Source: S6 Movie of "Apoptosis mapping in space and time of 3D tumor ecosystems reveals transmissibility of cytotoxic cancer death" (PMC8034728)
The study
The authors grow human cancer cells in 3D collagen gel inside microfluidic chips, alone or with T cells or fibroblasts, film them for 2-3 days, and develop software (STAMP) that tracks cancer cells and maps apoptotic deaths in time and space.

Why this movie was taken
It is the drug-treated condition of a co-culture experiment. Human MDA-MB-231 triple-negative breast cancer cells are mixed with primary breast cancer-associated fibroblasts (CAFs), 1 CAF per 6 cancer cells, with 1 µM doxorubicin. Cancer cells were pre-stained with CellTrace Yellow (shown red); the stain was applied selectively to cancer cells, not CAFs. CellEvent Caspase-3/7 reagent in the medium turns green where caspase is active, a sign of apoptosis; it is not specific to one cell type. Single panel: transmitted light (grey) overlaid with red and green, 5X objective. One image per hour, 70 frames; no clock or scale bar is visible.

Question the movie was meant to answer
With fibroblasts and doxorubicin both present, does caspase signal appear in the cancer cells, and if so when, where and in how many?

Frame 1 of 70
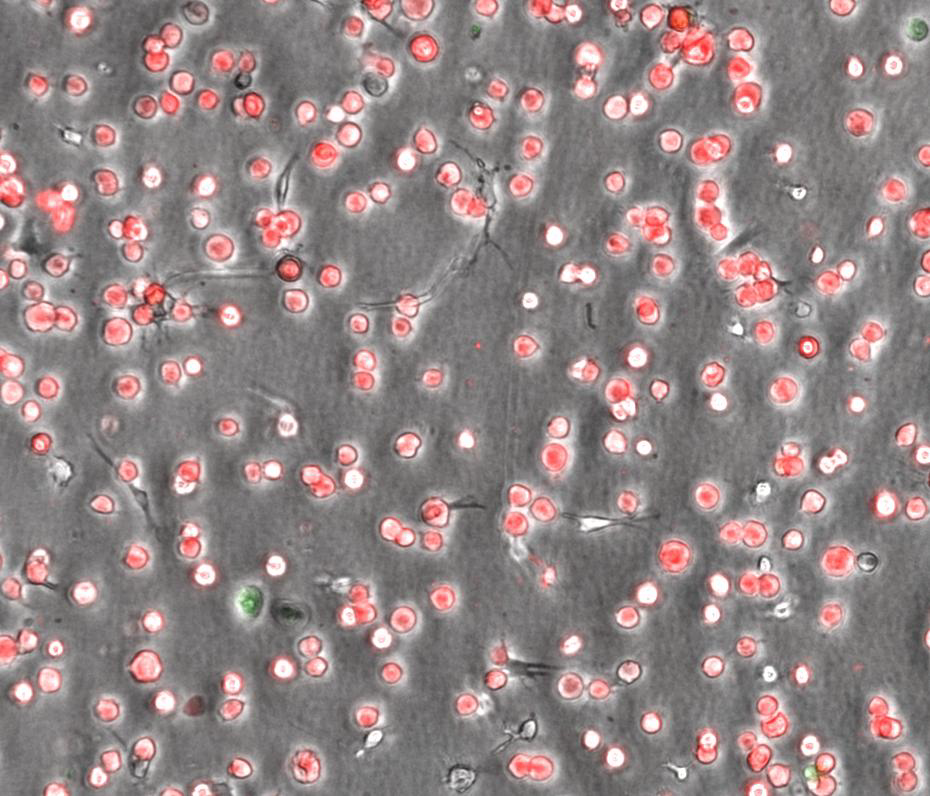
This collagen gel holds two human cell types that share a tumour's space: MDA-MB-231 breast cancer cells, identified by CellTrace, and unstained fibroblasts (CAFs). In other work, CAFs pull on and remodel collagen and secrete factors that can help cancer cells survive drugs. Doxorubicin intercalates into DNA and traps topoisomerase II on it, leaving double-strand breaks. If damage signalling permeabilises the mitochondria, caspase-3/7 becomes active and the CellEvent reporter lights up. MDA-MB-231 cells carry mutant p53, so that step is probably slow and uneven from cell to cell. The experiment asks whether, when and in how many cancer cells it occurs with CAFs nearby.

At the start, the cancer cells look largely intact: nearly all are round and CellTrace-positive, single or in small clusters, as expected of cells that have recently been embedded and have not yet gripped the matrix. Some CAFs have already spread into spindles or long branched processes, several touching cancer clusters. Caspase signal is confined to a few cells, the clearest being a swollen cell with little or no CellTrace. These few were probably damaged during handling, or are dying CAFs, so they set a low baseline rather than show a drug response.

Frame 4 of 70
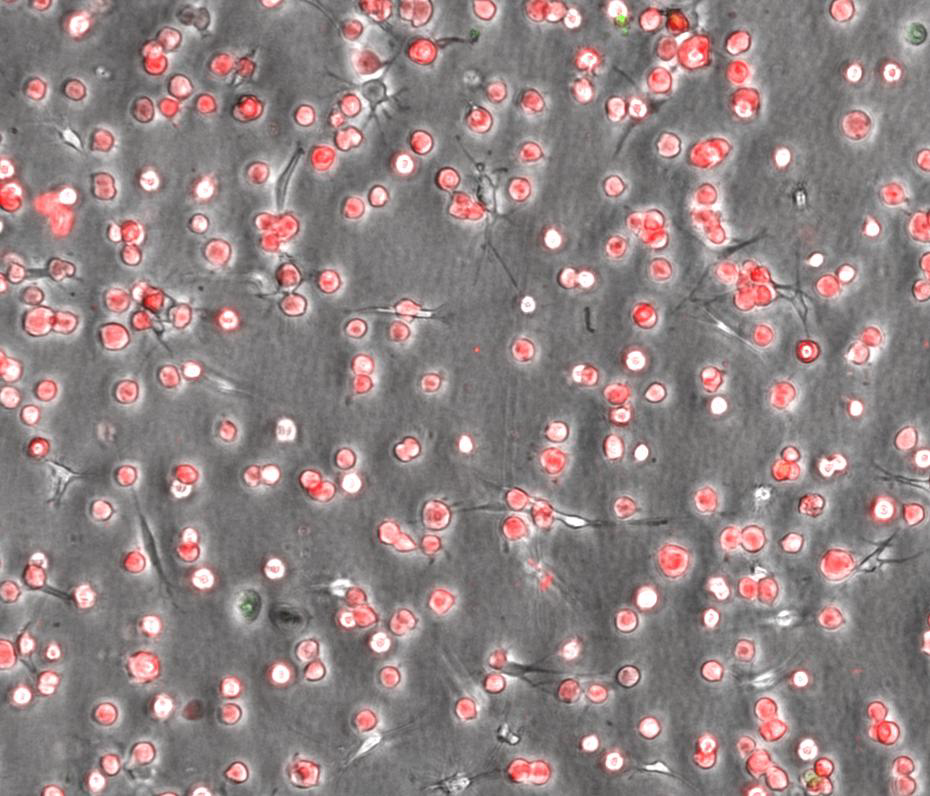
The CAFs are gripping the collagen well ahead of the cancer cells, so in these first three hours doxorubicin has not stopped them from spreading. An unstained round cell beside a large cancer cell flattens within an hour and then sends out branched processes. Another CAF, next to a cancer cluster, extends arms that reach a neighbouring CellTrace-positive cell. Such spreading probably runs on integrin adhesion and actin assembly, using proteins already in the cell. Most cancer cells stay round and almost in place.

Death remains sporadic. One cancer cell bulges, then becomes shrunken and lumpy without clear caspase signal. This could be early apoptosis before the reporter accumulates, or caspase-independent injury. Caspase signal has appeared as small spots against one cancer cell and probably strengthened in a clustered one, while the swollen cell has shrunk and dimmed, as an already dead cell might. So few early deaths fit handling damage at least as well as a drug response.

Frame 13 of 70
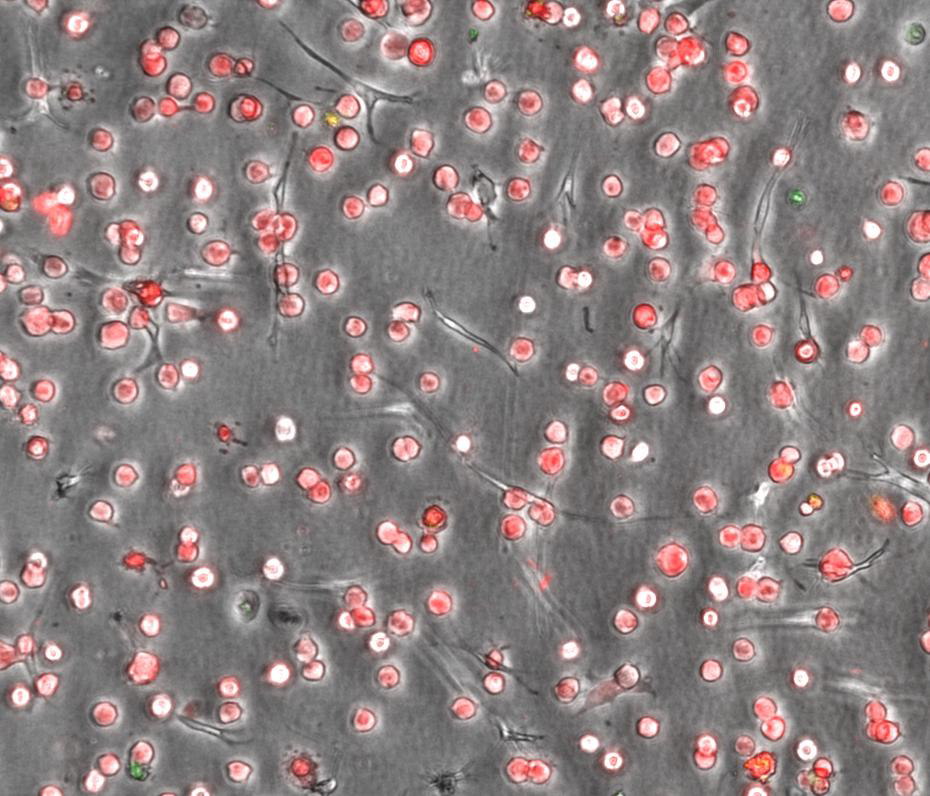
Cancer cells are now dying in a scattered minority, and shape collapse can precede the caspase signal. The lumpy cancer cell noted earlier condensed within an hour, yet its reporter signal became clear only some six hours later, which favours slow apoptosis over caspase-independent injury. Another lost its round outline and became caspase-positive within about two hours, so the pace differs between cells. Others have shrunk or broken into CellTrace-positive fragments with little caspase signal; their death route remains uncertain.

Caspase-positive bodies number only about six by hour 12, roughly 3% of the cancer cells counted at the start, against about 1% in the companion drug-free co-culture. That gap is too small to assign these deaths to doxorubicin rather than embedding stress. Most cancer cells remain round and intact.

CAFs die as well. An unstained cell that had been putting out arms in open gel rounds up and turns caspase-positive between hours 10 and 12, without ever carrying CellTrace, so this is almost certainly CAF apoptosis; another unstained cell beside a cancer cluster darkens and gains signal. At least one CAF has crumpled without signal. Many others keep lengthening and relocating, and a compact cancer cluster loosens where one stretches away, possibly through traction. Contact with CAFs has no obvious relation to death so far.

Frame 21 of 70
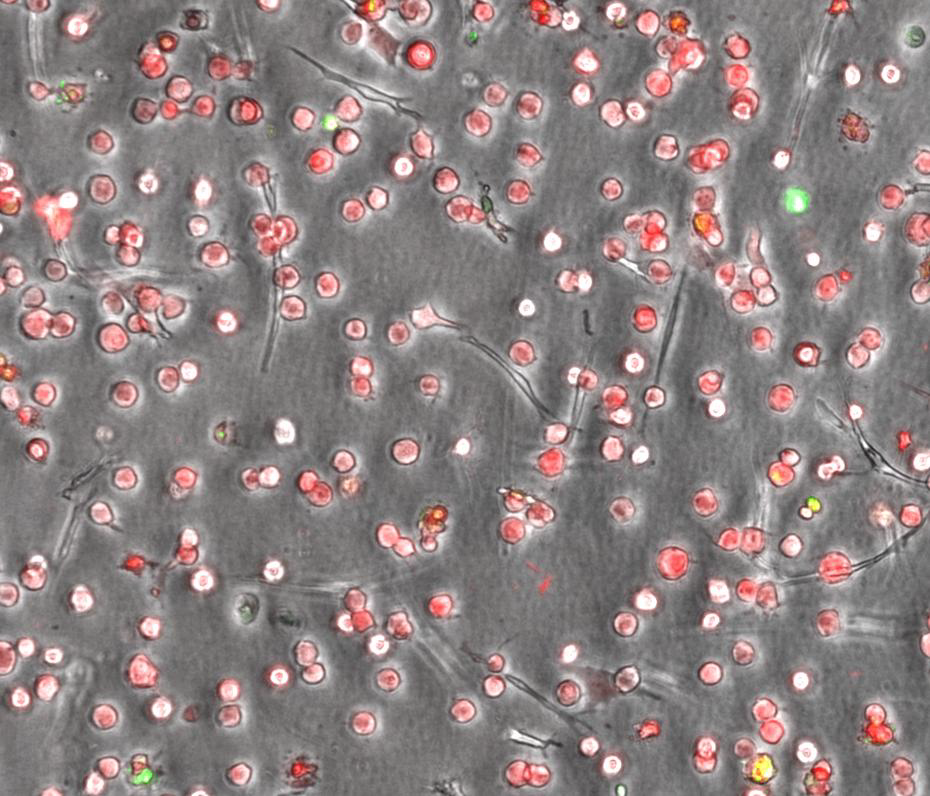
Apoptosis is now spreading through more of the cancer population, though most cells remain round and intact at hour 20. One clustered cancer cell darkens and condenses, then gains caspase signal over about three hours, while its immediate neighbours keep their outlines. Two cells that had already collapsed turn caspase-positive only now, one as its CellTrace fades, so several earlier deaths of uncertain route were probably slow apoptosis. Other cells have just shrivelled or fragmented with little reporter signal. This staggered timing could fit doxorubicin damage reaching the mitochondrial threshold cell by cell. Yet caspase-positive bodies amount to only about 6% of the starting cancer cells, against about 4% in the companion drug-free co-culture at this hour, so background death may still explain most of them.

CAFs die too: one beside a cancer cluster shrivels and gains weak caspase signal. The rounded CAF in open gel, now the brightest caspase-positive body, swells abruptly between hours 19 and 20, probably as its membrane begins to fail; it should not be counted as a cancer-cell death. Another CAF that had looked crumpled respreads into a spindle, so crumpling alone does not mean death. Other CAFs still migrate and elongate, and one cancer cell beside a CAF draws out toward it, through its own adhesion or CAF traction.

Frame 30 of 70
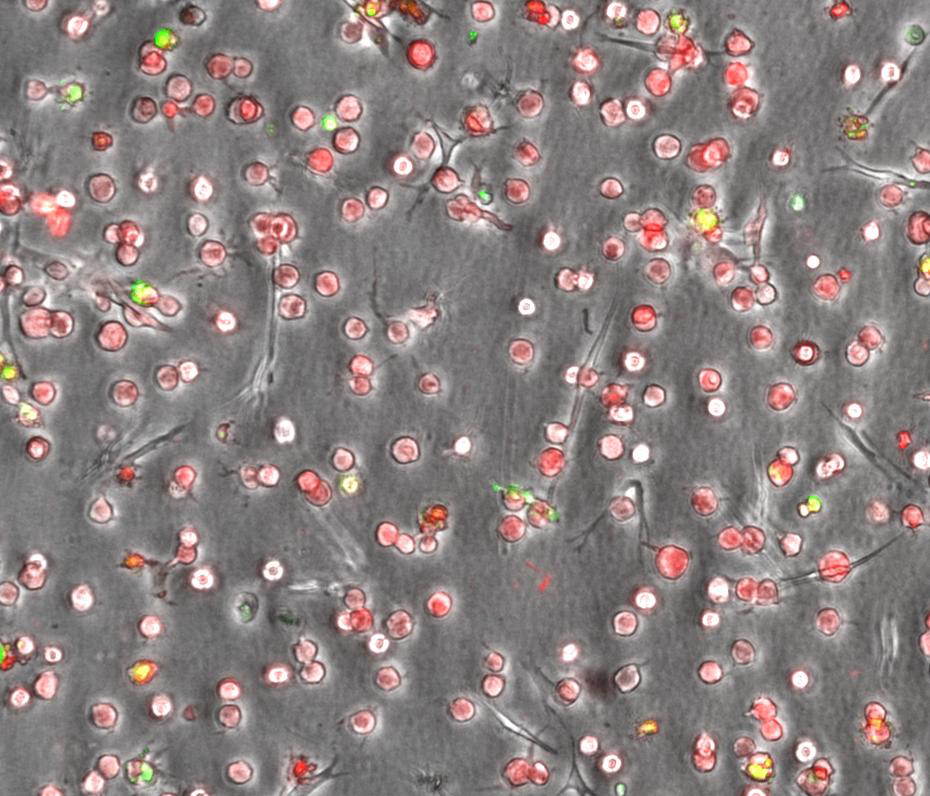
Apoptosis keeps spreading cell by cell, and the execution step is quick once it starts. One shrunken cancer cell goes from faint to strong caspase signal within about three hours. Another first loses its lobed shape and condenses, then gains signal more gradually. Several cells that had already collapsed now brighten too, while most cancer cells still look intact at hour 29. This remains consistent with doxorubicin damage crossing the mitochondrial threshold at different times.

The shrivelled CAF beside a cancer cluster strengthens its caspase signal, balloons at about hour 25, then contracts to a small body, supporting CAF apoptosis. The rounded CAF in open gel shrinks and loses about three quarters of its peak signal within some eight hours. If cancer cells lose signal as fast, the caspase-positive count at any moment underestimates cumulative death.

Another CAF migrates into a group of cancer cells and branches among them, so CAF motility persists under the drug. A nearby cancer cell condenses, then turns knobbly without clear caspase signal, so its fate is open. Elsewhere, a long process withdraws and the weakly CellTrace-positive cell at its end becomes ragged, suggesting lost adhesion or early injury.

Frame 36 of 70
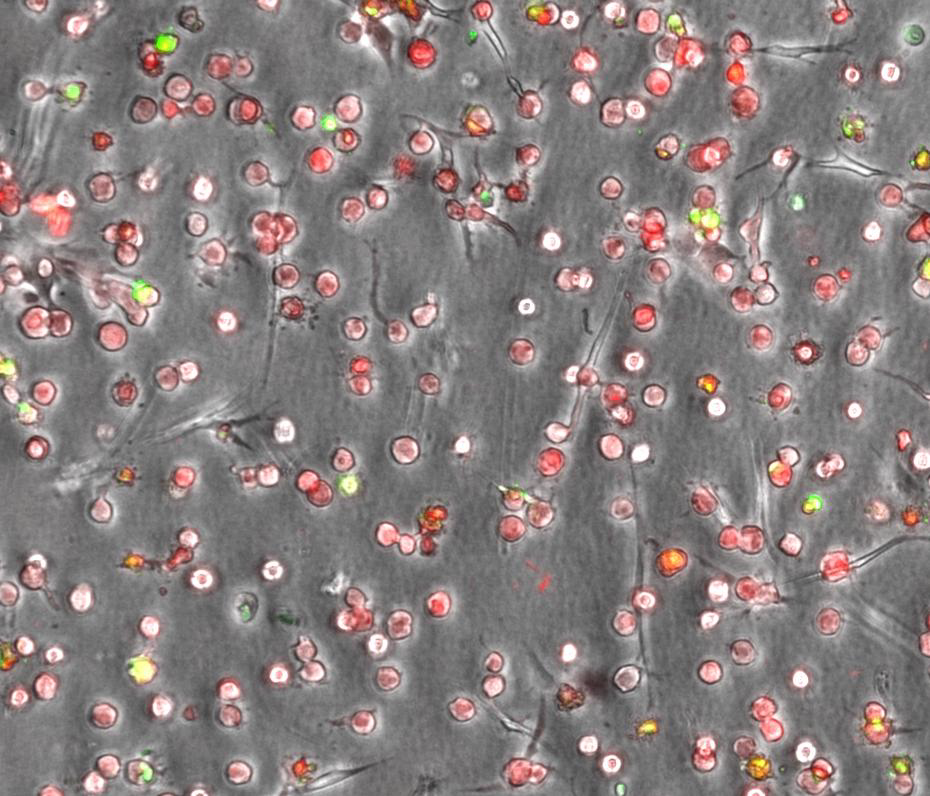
The execution phase of apoptosis is abrupt in individual cancer cells, while the population still dies asynchronously. Several round cells lose their smooth outlines within about an hour or two: one beside a long CAF process becomes rough and surrounded by small fragments between hours 34 and 35, still without clear caspase signal. Such bleb-like collapse probably reflects actomyosin contraction and membrane detachment, with the reporter lagging behind. The order varies: one large cancer cell gains caspase signal while still nearly full-sized, and another condenses and turns positive almost together.

The knobbly cancer cell among the CAF branches is now caspase-positive, supporting apoptosis. By contrast, the ragged cell noted earlier looks round and smooth without caspase signal, so raggedness there was probably reversible shape change or overlap with a CAF, not injury.

CAFs keep migrating and stretching, one drawing out into a long thin process, while cancer cells near CAFs and away from them die alike. Most cancer cells remain intact at hour 35.

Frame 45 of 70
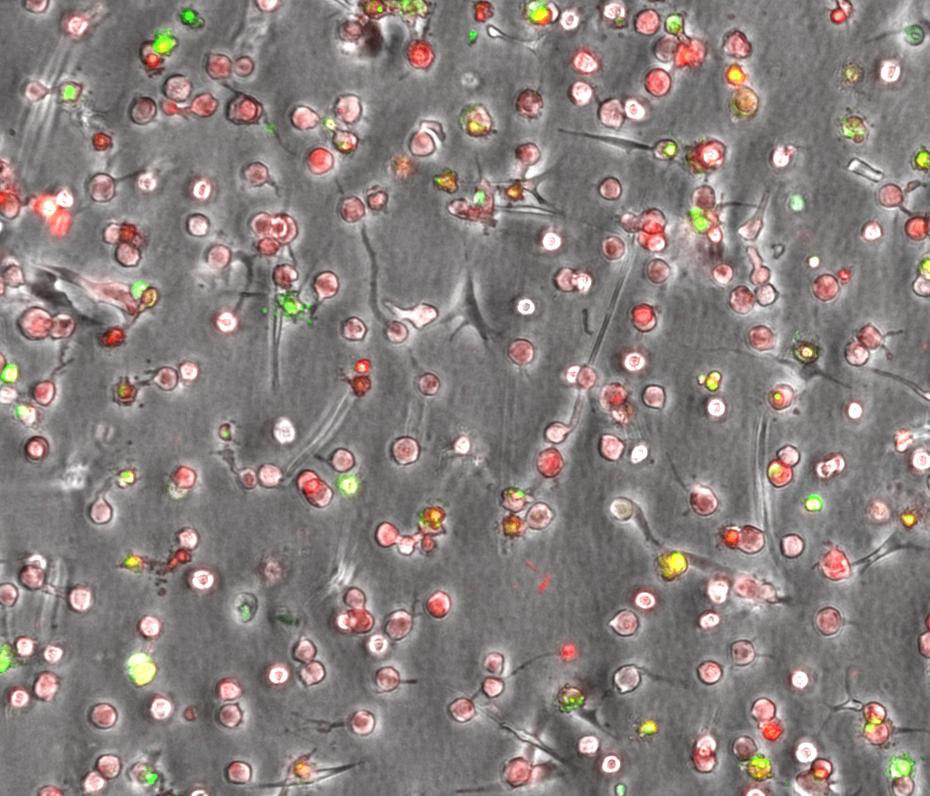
Cancer cells that had committed to collapse are now completing apoptosis, while new ones join at a modest, staggered rate. The cell that fragmented beside the long CAF process confirms the suspected reporter lag: caspase signal is clear in its body and scattered fragments by hour 38, then intensifies as CellTrace fades. The fragments are therefore probably apoptotic bodies, and late remnants like this one could be missed by counting only double-positive cells. The lag is not uniform: a nearby round cell darkens and roughens between hours 35 and 36, then shrinks, yet has no clear caspase signal at hour 44. It may be a slow apoptosis or a caspase-3/7-independent death.

CAFs remain motile under the drug. One sends forked arms to the fragmenting cell only after its collapse, so that contact cannot have triggered it. Another moves out of a cancer cluster and branches in open gel. Most cancer cells still look intact at hour 44, as expected if drug damage reaches threshold unevenly.

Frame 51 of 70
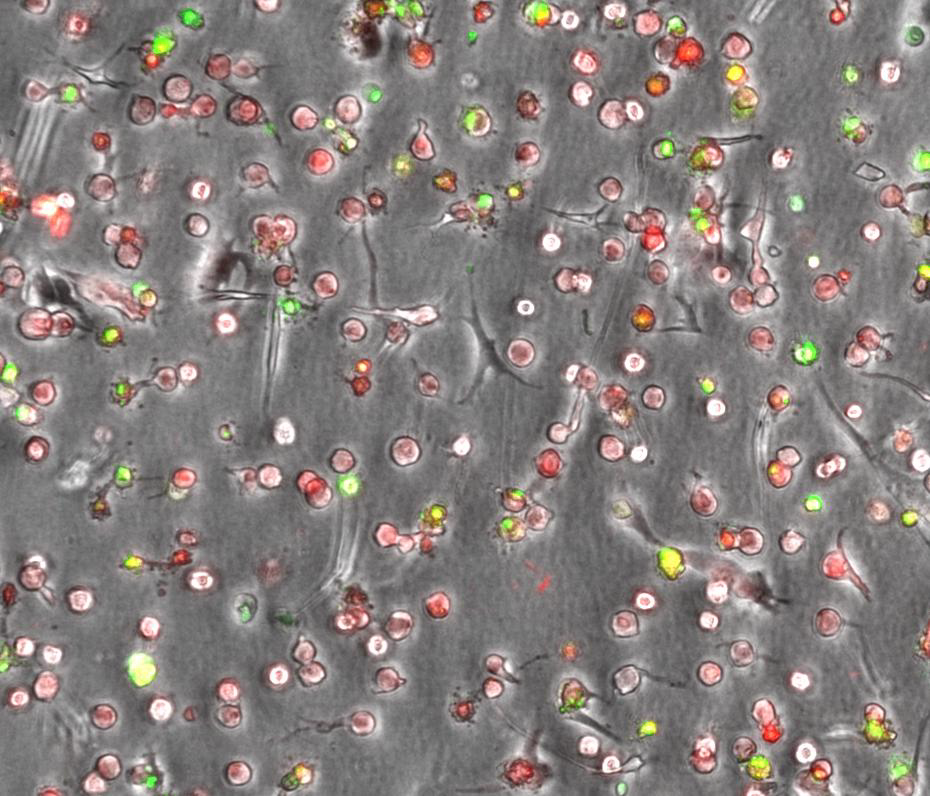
Apoptosis keeps recruiting cancer cells one by one, in two distinguishable patterns. An isolated cell with a smooth outline darkens and gains caspase signal between hours 47 and 48 while still nearly full-sized. By contrast, three others, one in line with a CAF bundle, turn dark and ragged with little or no caspase signal by hour 50; earlier delayed cells suggest that many such collapses are apoptosis, but caspase-3/7-independent death remains possible. Several already shrunken cells brighten. One small caspase-positive body balloons and turns diffuse between hours 45 and 47, then is compact again, probably because its membrane swelled and failed after apoptosis (secondary necrosis).

A CAF touching a cancer cell leaves as that cell's signal climbs over about four hours, then migrates to the isolated cell and arrives only after it has turned positive, so contact did not trigger that death.

Surviving cancer cells change shape under doxorubicin. One CellTrace-positive cell draws into a teardrop with a long process, and several round cells now carry thin tails. Another round, caspase-negative cell loses its sharp outline and becomes a broad, weakly labelled patch between hours 45 and 49, probably by spreading flat on a channel surface. Most remain intact.

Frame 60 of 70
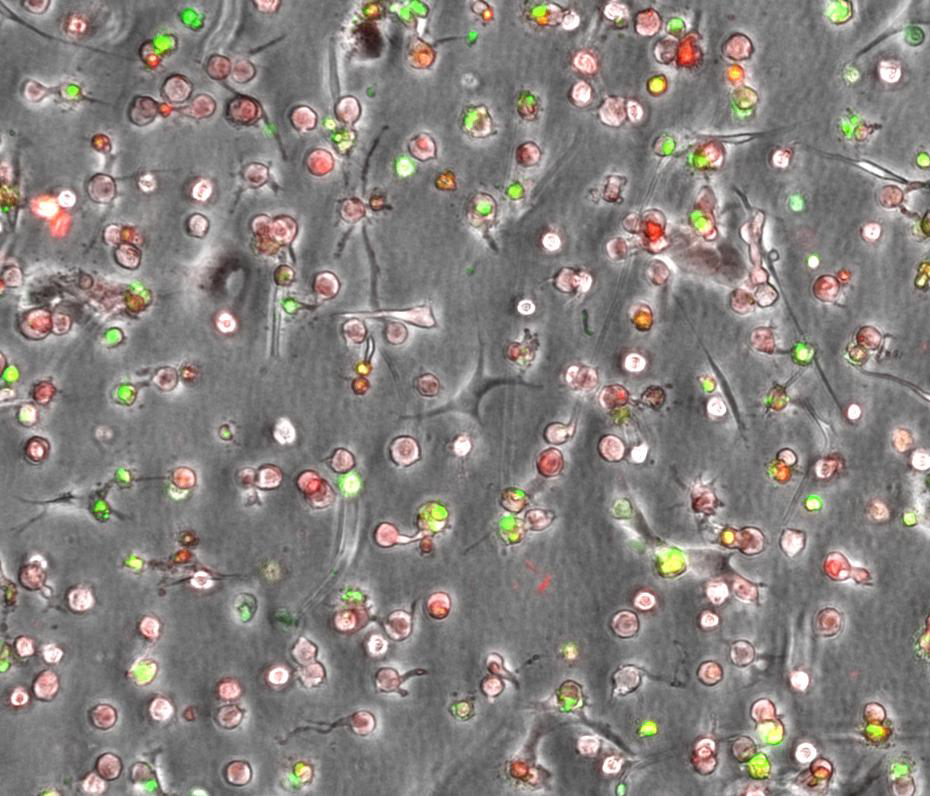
Delayed caspase activation now accounts for much of the unexplained collapse. The three cancer cells that were dark and ragged at hour 50 with little or no signal, including the one beside the CAF bundle, are caspase-positive by hour 59, weakening the case for caspase-independent death in those cells. New deaths show the same uneven lag. One round cell with a spot of signal breaks into a caspase-positive, fragmented body by about hour 53, while a nearby cell roughens between hours 53 and 54, darkens, and remains negative.

Loss of a smooth outline is not always death. One large round cell bursts into blebs at hour 55, yet is smooth and round again within about three hours and still lacks caspase signal at hour 59. This could be transient actomyosin blebbing or a failed division. Two other intact cells bleb or turn lobed in the last hour, so their fate is open.

One large, strongly caspase-positive cell shrinks and loses much of its signal within a single hour, between hours 56 and 57, probably by rupture or fragmentation (secondary necrosis).

A CAF crawls past an already caspase-positive cell and stretches beyond it, so motility outlasts nearby death. Most cancer cells still look intact.

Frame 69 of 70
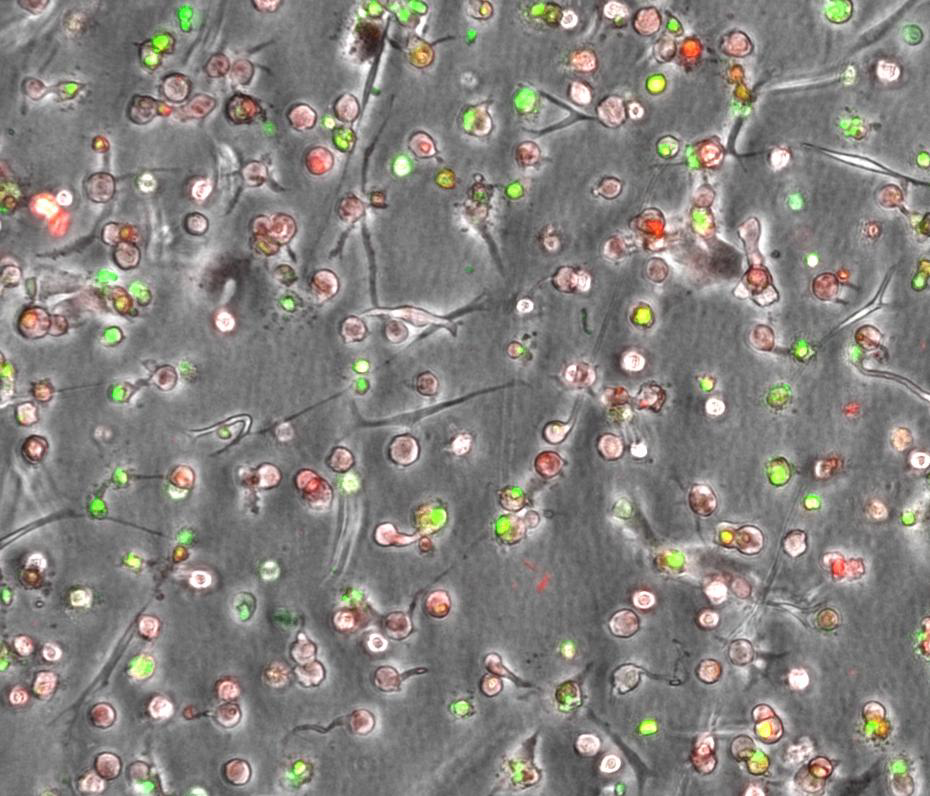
By hour 68, cancer cells have turned caspase-positive one at a time, with no collective wave, and most of the rest look intact. Dark cells with little caspase signal keep converting: one compact cell that was still mainly CellTrace-positive gains signal gradually and becomes strongly double-positive only in the last hours. Signals are also lost. The largest positive cell, beside a broad flattened cell, swells and then shrinks sharply between hours 60 and 61, and another dead cell ends as dark debris, so a final snapshot undercounts deaths.

Collapse does not decide fate. The two cells that blebbed or turned lobed at hour 59 are round again by hour 61 and stay without clear caspase signal, whereas the large cell that blebbed at hour 55 and re-rounded is caspase-positive by hour 63. Another round cell loses its outline between hours 60 and 62, leaving CellTrace-positive remnants still caspase-negative at hour 68, probably through lysis. A further cancer cell draws out into a spindle, then contracts into a lumpy body between hours 67 and 68; its fate is open. Many intact cancer cells now carry tails or processes.

CAFs still migrate and branch, one reaching an already caspase-positive cell.

